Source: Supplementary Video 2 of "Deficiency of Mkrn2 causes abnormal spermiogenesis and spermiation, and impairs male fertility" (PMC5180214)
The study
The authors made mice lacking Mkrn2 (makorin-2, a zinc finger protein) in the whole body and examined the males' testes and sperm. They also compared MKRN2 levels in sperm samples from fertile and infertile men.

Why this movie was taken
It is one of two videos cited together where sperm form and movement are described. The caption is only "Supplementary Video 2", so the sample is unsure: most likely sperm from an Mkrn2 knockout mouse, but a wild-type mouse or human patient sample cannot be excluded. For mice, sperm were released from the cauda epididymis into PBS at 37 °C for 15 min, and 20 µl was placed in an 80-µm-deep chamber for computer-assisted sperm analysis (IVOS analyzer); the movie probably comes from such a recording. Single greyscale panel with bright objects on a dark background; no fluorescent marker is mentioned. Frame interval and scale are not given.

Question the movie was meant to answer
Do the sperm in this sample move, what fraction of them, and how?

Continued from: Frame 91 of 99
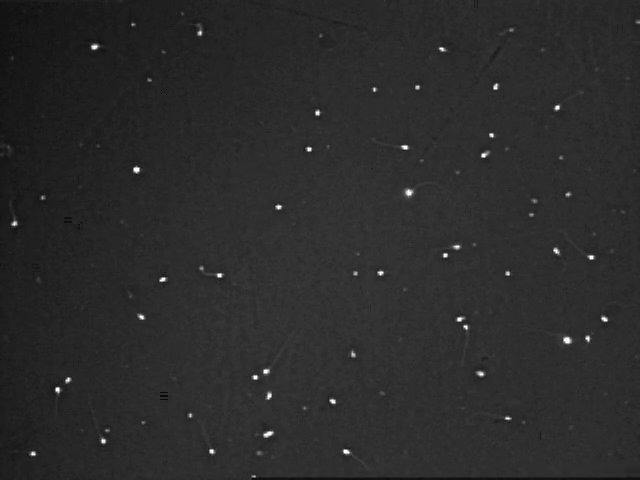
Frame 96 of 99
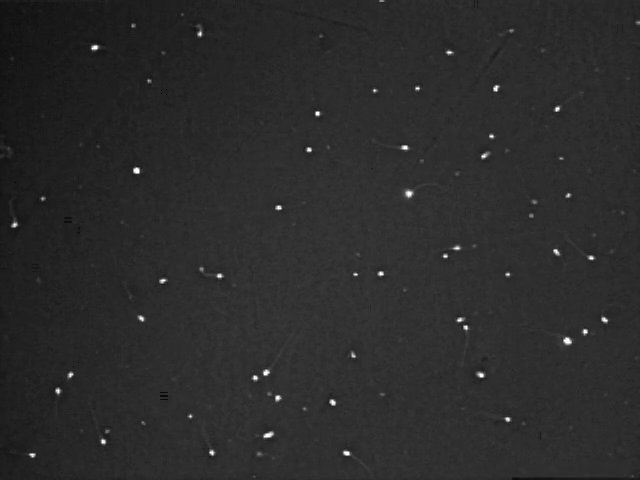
The head near the top now swings back. It returns over one head length in the opposite direction to its last move, ending near where it was ten frames ago, which fits a beating flagellum on a tethered or heavily dragged cell rather than a swimmer.

The most vigorous sperm shifts about one and a half head lengths, partly sideways, with one abrupt swing and partial recovery, so recoil still takes much of its output. It clears the dim body, which stays put, so the two only passed; overlap with that body probably contributed to its upright look. The swimmer toward the right side gains almost one and a half head lengths on its curving path, and the upper lower-left cell about one as it leaves its still neighbour behind, which rules out firm adhesion.

That cell's lower partner and the left-hand sperm hardly travel in this interval, so their slow progress is intermittent. The others, including those with arched and hooked tails, hold their bends, so the sample remains mostly immotile.

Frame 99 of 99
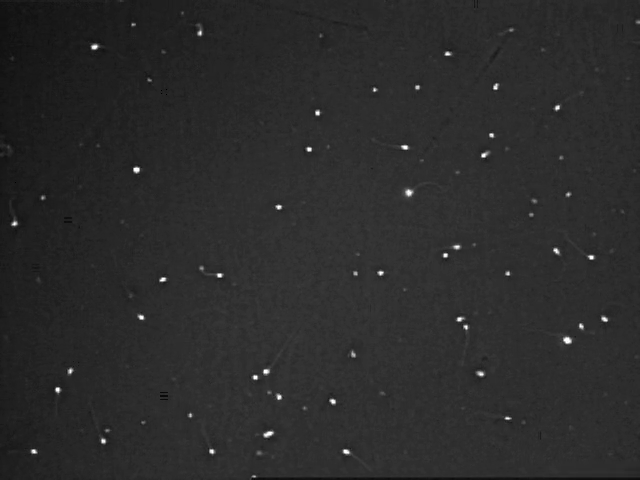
The sample ends as it began, with a few driven sperm among a largely immotile population. The swimmer toward the right side keeps the steadiest progress, climbing about one head length. The upper lower-left cell gains about half as much past its still neighbour. Its lower partner creeps a similar distance, mostly across its path. The most vigorous sperm swings nearly a head length and mostly returns. The head near the top sidesteps and comes back, still rocking about one place. The left-hand sperm does not travel.

Across the movie, four cells swim clearly, one of them only passing through, and two creep slowly. That makes about one in ten of roughly 60 bright bodies. A further cell, near the top, beats without getting away, and some tailless bodies may not be intact sperm. Fixed tail bends in the others suggest inactive axonemes. The movie cannot distinguish dynein, energy, activation or viability defects, nor tie them to Mkrn2 loss without the genotype and a control.

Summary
Each sperm's axonemal dyneins use ATP to slide microtubules and bend the flagellum; the bends push the head forward and swing it sideways. Only a small minority did this visibly. Two sperm were clearly swimming by frame 8 and a third by frame 17. A fourth entered at the lower right at frame 52 and left after frame 83. The three tracked throughout zigzagged, passed still neighbours without sticking (frames 31 and 83–96), and finished about 15, 18 and 23 head lengths from their starts. Averaged over several swings, each kept a nearly constant pace, about 0.17–0.27 head lengths per frame, so jumps and stalls were mostly head swings sampled sparsely. In the steadiest swimmer the sideways swing repeats about every four frames.

Two others crept about four to five head lengths: the left-hand sperm and the lower cell of the lower-left pair. The faint mark behind the left-hand sperm stayed put, so it was not its tail. The head near the top shifted about one head length by frame 36 and then only rocked. I saw no still sperm start swimming.

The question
Yes, some sperm move, but most do not. Among roughly 60 bright bodies, four swim clearly (about 6–7%), two slow movers bring this to about 10%, and the rocking cell to about 12%. The clear swimmers all head toward the same side, within about 20 degrees overall, so a weak drift or a shared response to flow cannot be excluded. Their regular head swings, the late turn of one and the different headings of the slow cells show that flagella do the work. Side-to-side motion is largest in the sperm that passed its neighbour near the lower edge (frames 45, 52 and 86). Most visible tails keep their bends from frame 1 to 99.

The companion recording, whose sample is also unnamed, is much denser (about 400 heads). About two thirds of its heads moved over the same stretch, against about one in nine here. Its swimmers go in all directions at a similar pace, about 0.2 head lengths per frame. If the two were filmed alike, the main difference is how many sperm swim, not how fast the swimmers go. Speed and beat frequency cannot be given without timing and scale, small tail beats may go unseen, and without genotype or species the movie cannot link this to Mkrn2.

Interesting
First, sperm fall into clear swimmers at an ordinary pace, a few slow movers and a still majority. This could reflect an activation threshold, varied energy supply or mixed viability. Bicarbonate raises the beat of mouse cauda sperm from about 3 to 9 Hz [PMC2991337], so medium matters. I am fairly sure of the pattern but not the cause. Viability dye, bicarbonate with energy substrates, a cAMP analogue, and ATP reactivation of demembranated sperm would separate these.

Second, wasted sideways motion need not be a defect: normal mouse sperm convert only about a quarter of their path into progress, and some beat while tethered at the head [PMC4354980]. The widest swinger here has a similar ratio, and the head near the top may be tethered. Arched and hooked flagella, by contrast, hold their shape; stiff axonemes, death or a retained droplet are possible. High-speed imaging at high magnification and electron microscopy of axonemes and necks would test this.

Third, many bodies show no tail, including some swimmers. Optics must therefore hide some flagella, yet detached heads could exist among the still bodies. My confidence in detachment is low. Counting DNA-stained heads against tubulin-stained tails, with littermate controls, would show whether detachment is real.

